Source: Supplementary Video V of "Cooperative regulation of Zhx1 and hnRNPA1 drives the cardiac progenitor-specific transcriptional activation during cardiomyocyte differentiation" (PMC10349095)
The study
The authors differentiate mouse (46C) and human embryonic stem cells into cardiomyocytes in culture and test what the zinc-finger and homeobox protein Zhx1 does in this process, by knocking it out, lowering it at chosen stages, or overexpressing it.

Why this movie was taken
It belongs to the overexpression test. The text cites it for the Rs26-Zhx1 line, mouse embryonic stem cells with full-length Zhx1 driven by the CAG promoter from the Rosa26 site (about 25-fold overexpression), put through cardiomyocyte differentiation as an attached culture. The day of filming is not stated; the related measurements were made at about day 8. It is a single panel that appears to be plain transmitted light, with no fluorescent marker described, so colour tints carry no stated meaning. No clock or scale bar is visible; frame interval and pixel size are not given. The white cross in the first frame looks like a screen cursor, not part of the sample. No control is shown alongside.

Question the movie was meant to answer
Does any part of this culture move spontaneously, and if so where, how often and how evenly across the field?

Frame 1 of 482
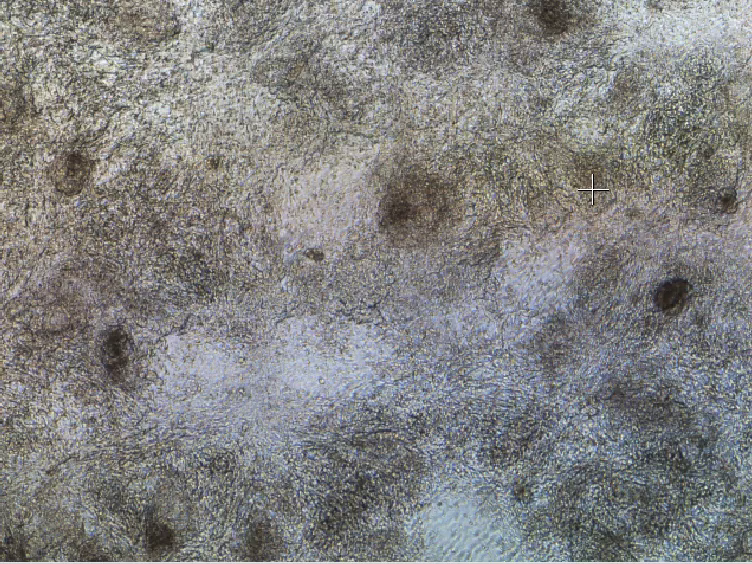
These mouse embryonic stem cells, carrying extra Zhx1 from the Rosa26 site, have been pushed toward heart muscle and have grown into a crowded, attached sheet. In transmitted light, cell depth and density make the contrast: the cells pile into thick, dark mounds joined by thinner, brighter stretches, one of which, near the lower edge, looks almost like a single cobbled layer. The small, very dark, sharply bounded bodies are probably compact cell clumps or dying cells; without markers, neither these nor the mounds can be called cardiomyocytes.

In other work, young stem-cell-derived cardiomyocytes fire on their own, through membrane pacemaker currents and calcium released from internal stores. Each action potential raises cytosolic calcium, which lets myosin pull on actin in the sarcomeres, and gap junctions pass the excitation to neighbours. A well-coupled patch therefore twitches as one and tugs passive cells along with it, while separate patches can keep their own rhythms.

The test is whether this Zhx1-rich culture has made working muscle, and how widely. A single frame cannot show contraction, so for now the culture is simply dense and continuous enough to transmit force. With no control alongside, any beating will show function, not how much Zhx1 adds.

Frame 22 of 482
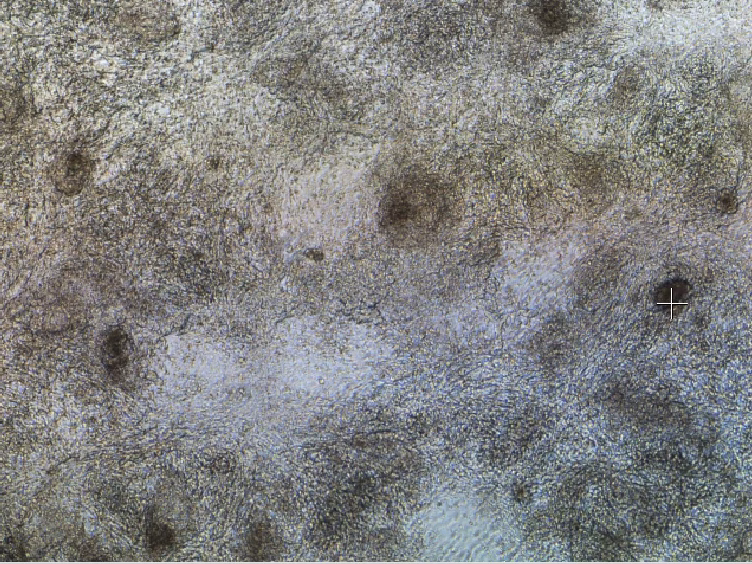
The culture is already beating. A contraction is travelling round the sheet, and four neighbouring groups of cells take part in turn. The upper-right group, above the compact dark body, is shortened when filming starts. By frame 4 the compact-body group, the thick cells between that body, the elongated mound and the thin cobbled patch, has pulled in hard: it draws the compact body toward itself and moves the small body beside the thin patch by roughly half a cell's width. The lower-left group, below the oval dense body, shortens at about the same time. The upper-left group, between the central mound and the dense body on its far side, follows at frame 8 and peaks at 12. By frame 22 nearly everything has returned to its starting place.

Inward movement that reverses is what sarcomere shortening and elastic recoil would produce, so much of this sheet is probably working muscle. In known cardiomyocytes, calcium entering the cytosol lets myosin pull on actin, and gap junctions pass the excitation on. The order suggests such spread, although the recorded picture renews only about every four frames, so smaller delays are hidden. The central mound barely moves.

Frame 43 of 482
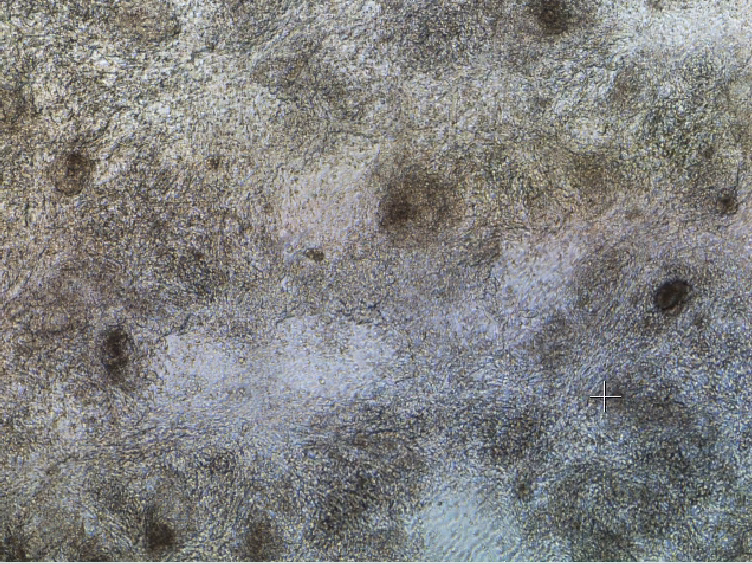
A second beat is crossing the sheet, after a rest that lasts until frame 30. Cells just above the central mound shorten first, at frame 31. The upper-right group follows at 35 and the compact-body group at 38, and by 43 the lower-left group has begun while the upper-right cells let go. The compact-body cells again draw the compact body and the small body by the thin patch toward themselves, as they did at frame 4, and the upper-left group is still waiting.

This order, from group to adjoining group, is how excitation would spread from one pacemaker site through coupled muscle. Each group shortens as calcium reaches its own myofilaments, then relaxes while the next is still pulling. The source is probably at or just beyond the upper margin of the field, since that is where shortening appears first.

The upper-left group lies directly beside the first cells to shorten, yet it stays slack. Excitation therefore does not seem to cross that border at once; either coupling there is weak or the upper-left cells are not yet excitable.

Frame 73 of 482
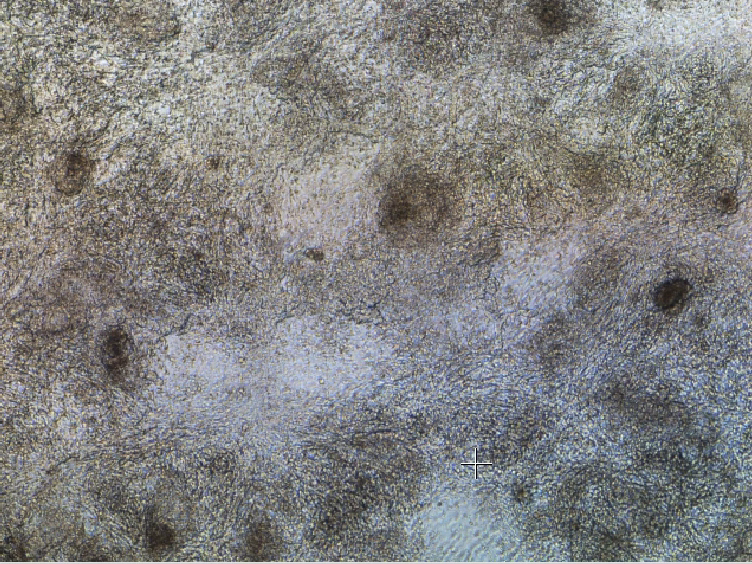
The second beat completes its path, and a third has started. By frame 47 the compact-body group is letting go, so the compact body and the small body by the thin patch slide back, while the lower-left group reaches full shortening. The upper-left group begins then and peaks at 52, last of all. By about frame 60 the whole sheet is slack.

If this is muscle, each group relaxes as pumps return calcium to the stores and the stretched surroundings draw the cells back to resting length. The return of the same bodies to the same places, while the picture elsewhere is still, is better explained by elastic recoil than by image compression.

The beat has gone round the nearly motionless central mound, from the upper-right side through the compact-body and lower-left groups to the upper-left. At frame 68 the cells above the central mound shorten again, 37 frames after their last onset. The repeat from the same place supports a pacemaker nearby, although a wave that has travelled right round the sheet and re-entered would also return there.

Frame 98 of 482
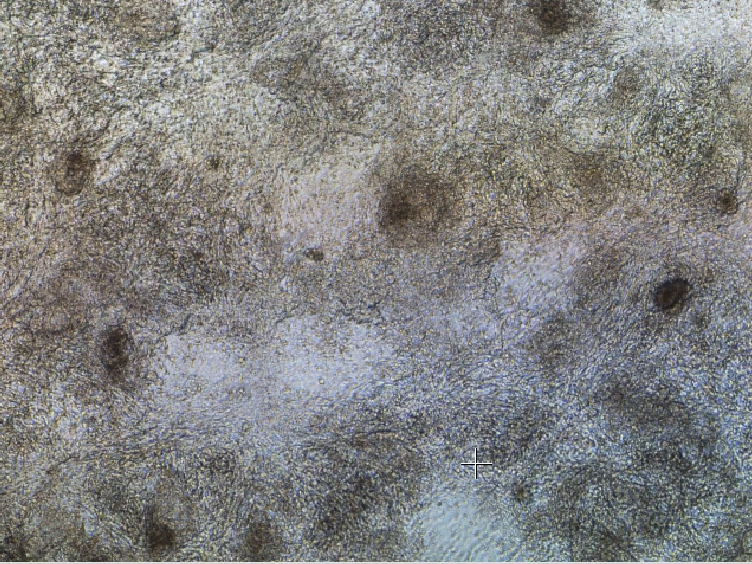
The third beat sweeps the sheet in about 20 frames, and this time it seems to have two starting places. The cells above the central mound have been short since frame 68. At 77 the inner part of the upper-right group shortens, but so does the far corner of the lower-left group, well away from it. By 82 the upper-right and lower-left groups are both contracting, and at 85 the compact-body and upper-left groups join. The upper-left group peaks at 90, and by 98 the sheet is almost slack again.

The lower-left cells now move before the compact-body group that lies between them and the upper right. A single wave coming round through the compact-body cells would not give that order, so the lower left probably holds its own pacemaker, or receives one from outside the field. In young cardiomyocytes many cells can depolarise on their own, and normally the first to reach threshold captures its neighbours through gap junctions.

The compact body and the small body by the thin patch are drawn in and released once more, so the force is real and repeatable, while the central mound hardly stirs.

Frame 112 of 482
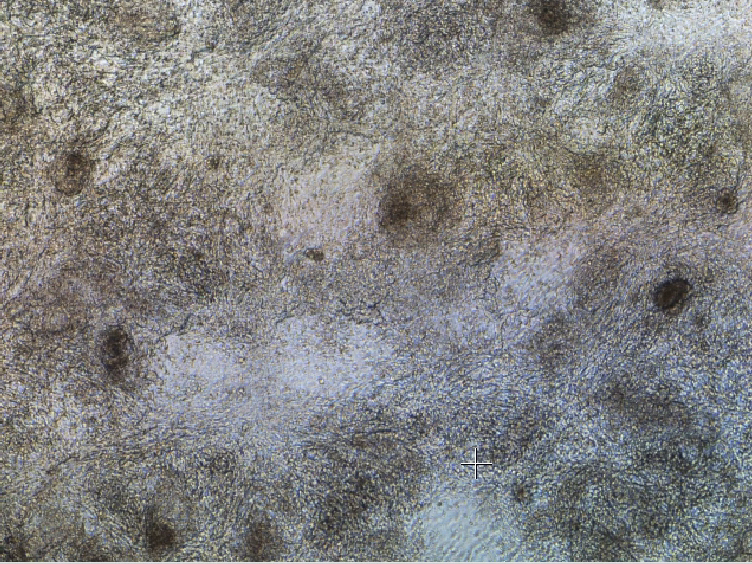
The whole sheet is at rest. The upper-right, compact-body, lower-left and upper-left groups all hold their relaxed positions, and the bodies they tugged during the last beat lie where they lay before it. Only faint texture changes remain, with no movement.

This is the diastole of the culture. If these cells are cardiomyocytes, cytosolic calcium is low, myosin is detached from actin, and pacemaker currents are slowly carrying some cells back toward threshold. A rest shared by all four groups shows that their beats still fall close together in time, as they would if excitation passed between them or if their own rates were similar.

The stillness is also a useful comparison. The recorded picture continues to be refreshed, yet no cells appear to shift, so refreshing alone does not produce the inward pulls seen during the beats.

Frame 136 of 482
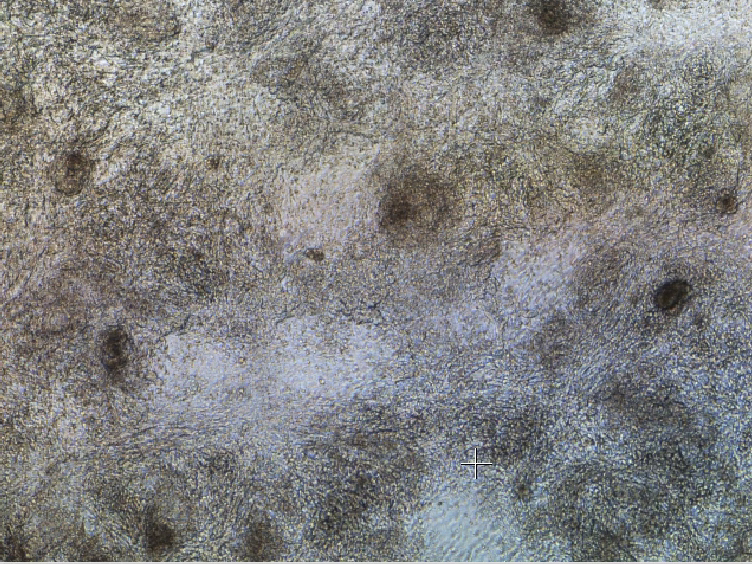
The fourth beat is spreading from the upper-right side. After rest to frame 119, the cells above the central mound shorten at 120, the inner upper-right group at 125, and the outer upper-right and compact-body groups by 128. The lower-left group joins at 132. At 136 the compact-body group is still fully shortened, holding the small body by the thin patch about four-tenths of a cell's width out of place and the compact body a little, while the upper-right cells have mostly let go. The upper-left group has not yet moved.

The route repeats that of the second beat, so the same site above the central mound is probably leading. If this is muscle, its pacemaker current reached threshold first and gap junctions carried the excitation on. The pause since its last onset, about 52 frames, is longer than the 37 before it, so this pacemaker is not strictly regular, and a fixed image refresh would not give such uneven gaps.

The slack upper-left group, next to the source, again shows that excitation does not take the short way across that border.

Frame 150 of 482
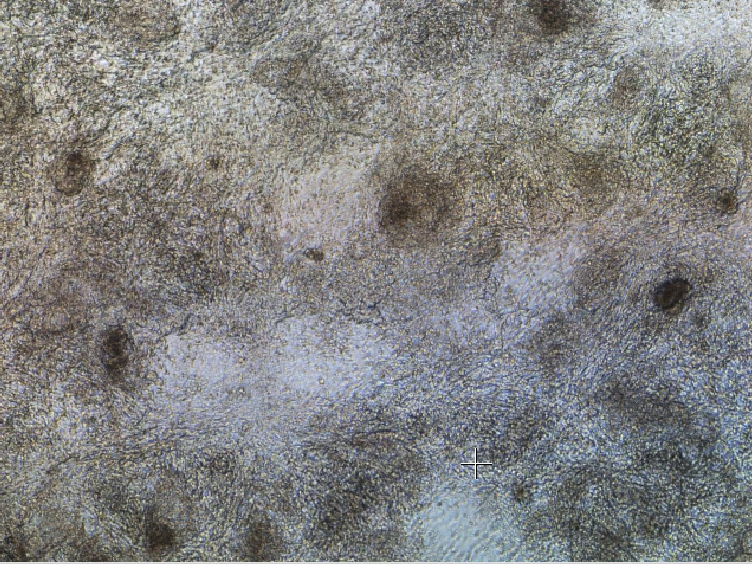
The fourth beat ends in the upper-left group. At frame 138 the compact-body group starts to let go and the upper-left cells start to shorten; by 141 the upper-left group is at its peak and the lower-left group is releasing. A strip of cells between the lower-left group and the thin cobbled patch shortens late as well. By 150 almost all of the sheet is slack.

The small body beside the thin patch slides back toward the patch during this relaxation and then stays in its resting position. That is recoil: calcium has fallen, myosin has released actin, and the stretched sheet has returned the body to where it lay before the beat.

The upper-left cells have shortened after the lower-left cells in every beat so far, by about three to six frames. This fits excitation reaching them from the lower left, round the quiet central mound, although the coarse renewal of the picture prevents a measured wave speed. A shared driver with a fixed delay would look the same.

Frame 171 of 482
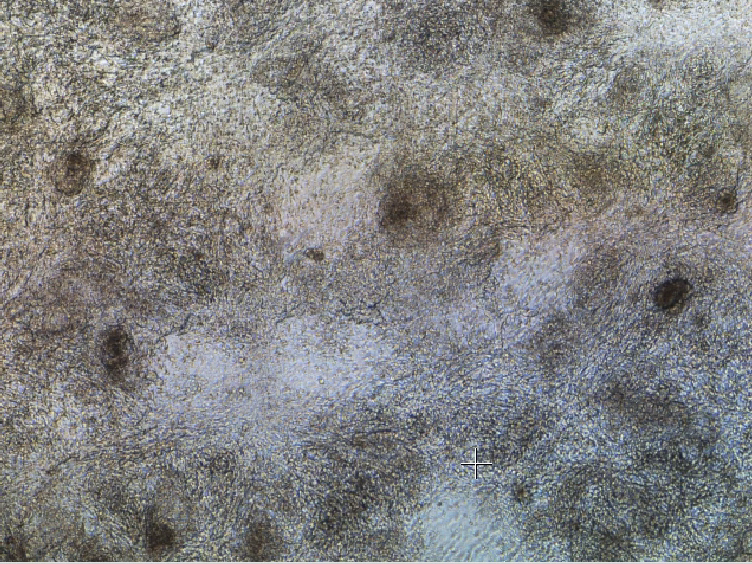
The fifth beat has begun in the cells above the central mound. The sheet is slack to frame 161; these cells shorten at 162 and the upper-right group is contracting by 167, where it remains at 171. The compact-body, lower-left and upper-left groups have not yet followed in force, so this frame catches the front partway.

The grainier contrast that appears among these thick cells comes with inward movement, so it reflects shortening cells that thicken and bend the light differently. If this is muscle, pacemaker cells near the upper margin have fired again and their neighbours are being recruited through gap junctions, with calcium rising in each cell as the excitation arrives.

The interval since this site's last onset is about 42 frames, between the earlier gaps of 37 and 52. The source therefore seems stable in place, while its timing wanders. The small body by the thin patch is in its resting position because its own group has not yet contracted.

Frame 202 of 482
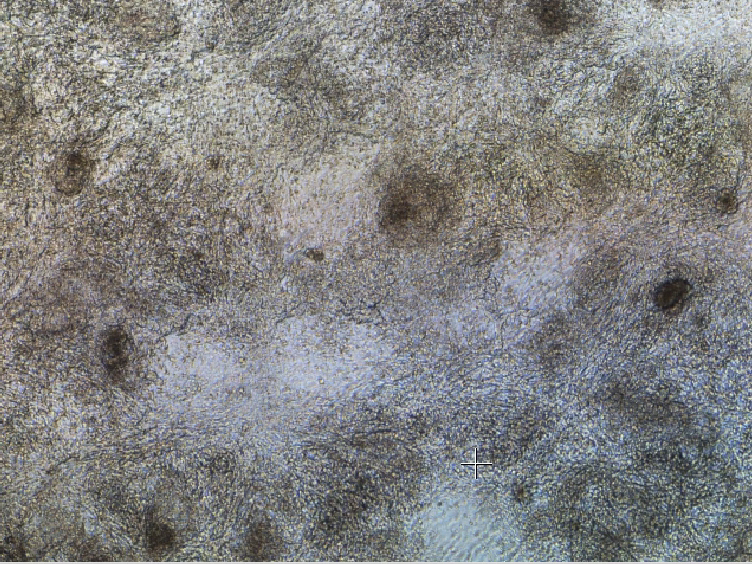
The fifth beat finishes its round and the culture rests. At frame 172 the compact-body and lower-left groups shorten together, while the outer upper-right cells stay contracted. The recording hardly renews between 172 and 180; then the upper-left group starts, and it peaks at 183 as the compact-body cells let go. The small body by the thin patch and the compact body are drawn in and released with that group. Relaxation is nearly complete at 191, and the sheet is still to 202.

If this is muscle, calcium rises and myosin shortens each group in turn, then pumps clear the calcium and stored elastic tension restores length. The upper-right side has led again, and the upper-left group has come last, as in earlier beats.

The lower-left group moves with the compact-body group here, without a visible lag. Either the wave crossed quickly, or the lower left fired from its own source at nearly the same time, as it seemed to do at frame 77; the poor time resolution around 172 cannot separate these.

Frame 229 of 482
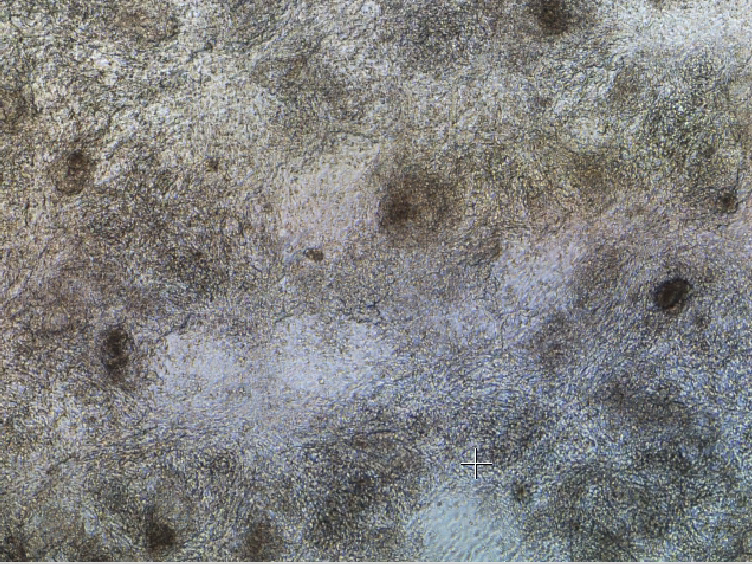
The sixth beat reverses the order between the two sides of the compact body. After rest to frame 212, the compact-body group shortens first, at 213, together with the corner of the lower-left group. At 218 the lower-left group is fully engaged, and at 221 the upper-left and upper-right groups contract. Until now the upper-right group has shortened before the compact-body group; here it follows by about eight frames. By 226 the compact-body cells are releasing, and the two upper groups are still short at 229.

If this is muscle, leadership has passed from the site near the upper margin to one or more sites lower in the sheet. The faster pacemaker captures the rest, so a small change in either rate is enough. In human stem-cell-derived sheets one pacemaking source stayed put over a 20-minute recording and moved only over days [PMC5339708], so a switch within one clip suggests closely matched competitors.

The compact-body group's onsets are about 41 to 47 frames apart in recent beats. At ordinary video speed, a guess, that is about 35 to 42 beats per minute, close to the 43 reported for mouse stem-cell-derived cardiomyocytes [PMC4575154].

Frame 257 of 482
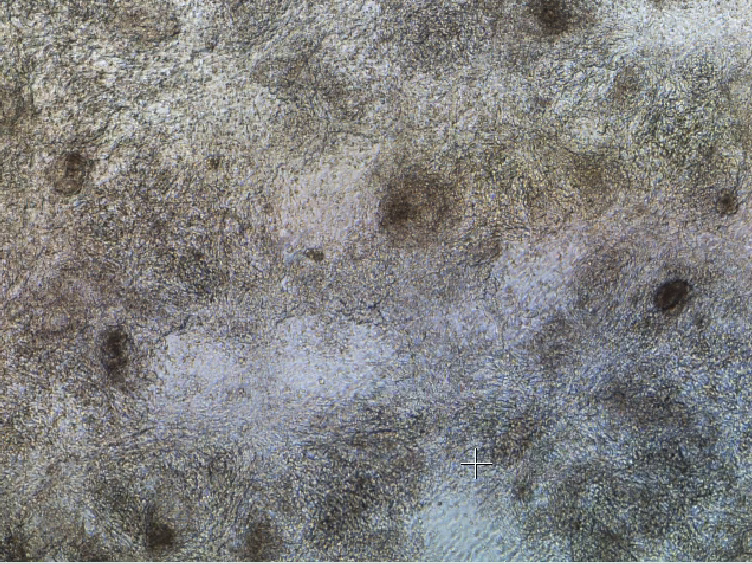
The seventh beat starts in the lower-left group. First the upper-left and upper-right cells finish the previous contraction, mostly releasing by 234, and the whole sheet is slack from about 240 to 251. At 252 the lower-left group shortens almost alone; only a small spot at the margin beyond the compact-body group stirs with it. At 256 the compact-body group contracts and draws in the small body by the thin patch, and the nearest edge of the upper-left group begins to shorten. The upper-right group is still at rest at 257.

The cells around the oval dense body move because they belong to the beating sheet, or are pulled by it; the oval body itself hardly shifts.

If this is muscle, pacemaker cells in or beyond the lower-left corner have now reached threshold first. The source that led the first beats, above the central mound, is silent here, probably because it has not finished depolarising. The spot beyond the compact-body group hints that this group has a trigger of its own, so its four-frame delay need not be conduction from the lower left.

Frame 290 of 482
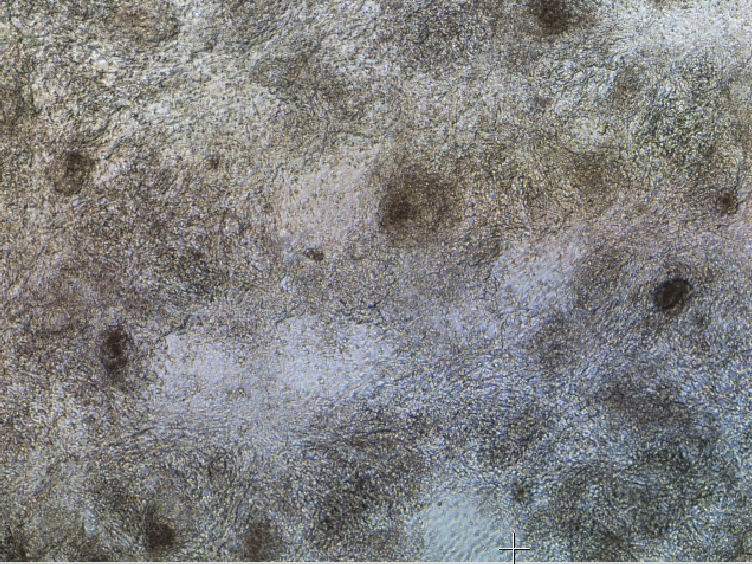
The seventh beat passes upward and dies out in the upper-right group, and the eighth begins. At frame 260 the upper-left group and the inner edge of the upper-right group shorten while the compact-body cells are at their peak. By 264 the compact-body cells are letting go, and the small body by the thin patch moves back. The outer upper-right cells peak alone at 269 and relax after 273, so the sheet is slack only from about 277 to 285. At 286 the lower-left group shortens again, and by 290 it has been joined by the near part of the upper-left group and the outer margin of the compact-body group.

If this is muscle, excitation now reaches the upper-right group last, from the compact-body or upper-left side, where it led in the first five beats. Its cells shorten from the inner edge outward, as they would with a wave entering from there.

The lower left has started two successive beats, about 34 frames apart, faster than the earlier rhythm. A pacemaker that fires sooner keeps resetting its slower rivals, which may explain why the upper source no longer leads.

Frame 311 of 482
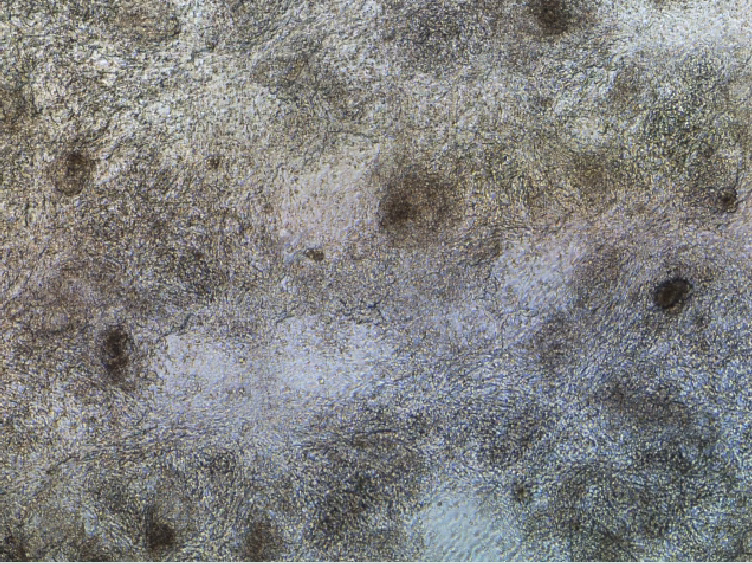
The eighth beat crosses the sheet in a clear sequence. At frame 295 the compact-body and upper-left groups are both fully shortened, after the lower-left start at 286 to 290. At 299 the inner upper-right cells shorten as the upper-left cells let go. By 307 the compact-body group has relaxed and the outer upper-right cells peak by themselves, and they are still short at 311.

The bodies report these pulls directly. The compact-body group first draws the compact body and the small body at the far right edge toward itself. When the upper-right group takes over at 307, both are tugged the opposite way. Image refreshing would not pull the same bodies first one way and then the other in step with the cells on either side.

If this is muscle, excitation has again entered the upper-right group from its inner edge. Each group relaxes on its own schedule as its calcium is cleared, so neighbouring patches spend part of the cycle stretching one another. The force is local to each group, but almost the whole sheet takes part.

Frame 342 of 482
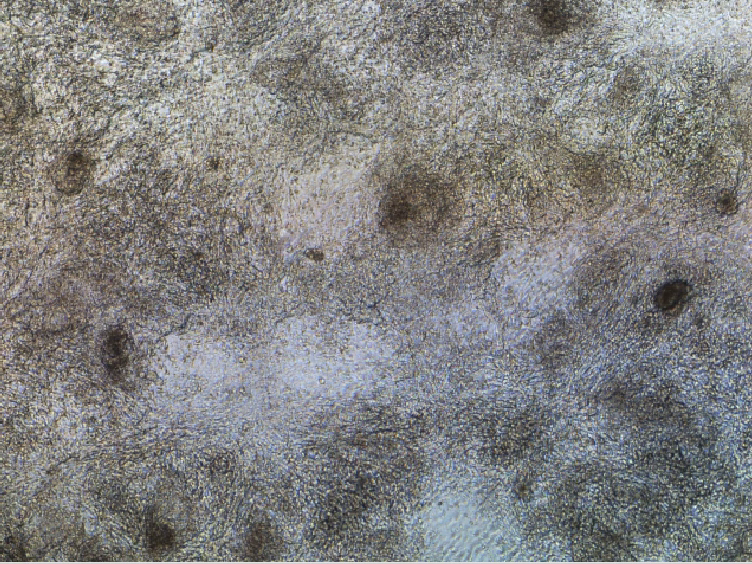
The groups are drifting apart in time during the ninth beat. The outer upper-right cells finish the previous contraction by about 316, just as the corner of the lower-left group shortens again. The lower-left group is fully engaged at 321 and the upper-left group at 325 to 329. Only at 334, when the upper-left cells are already letting go, does the compact-body group contract; it draws in the small body by the thin patch and holds it to 342. The upper-right group is still slack.

The compact-body group now follows the lower left by about 13 frames, compared with about four at 252 to 256 and up to nine at 286 to 295. If excitation passes between them, conduction is slowing; if each group keeps its own pacemaker, the slower one is simply falling behind. In heart tissue, areas rich in non-muscle cells can delay or block waves [PMC6438583], but none is identified here.

The lower-left and upper-left groups keep their short delay of about four frames, so these two remain well coupled or share one driver.

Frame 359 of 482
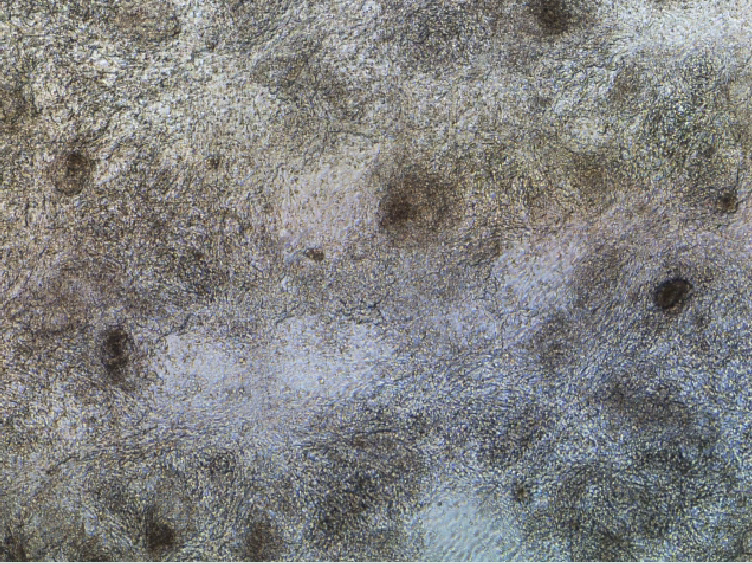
The ninth beat ends in the upper-right group. At frame 343 its inner edge shortens while the compact-body group is still contracted. At 347 the compact-body cells let go, and the small body by the thin patch returns to its resting place. The outer upper-right cells peak at 351 and release from 355, tugging the compact body slightly toward themselves as they shorten. By 359 those cells are almost slack, but the corner of the lower-left group has started again, at about 356.

If this is muscle, excitation entered the upper-right group through its border with the compact-body group, as in the previous beats, and calcium clearance then relaxed each group in turn. The shift of the compact body is therefore a real pull, first one way and then the other, rather than a redrawn outline.

Because the lower left restarts before the upper right has fully relaxed, the culture no longer has a clear shared rest. Its groups still beat regularly one by one, but their phases have spread across most of the cycle.

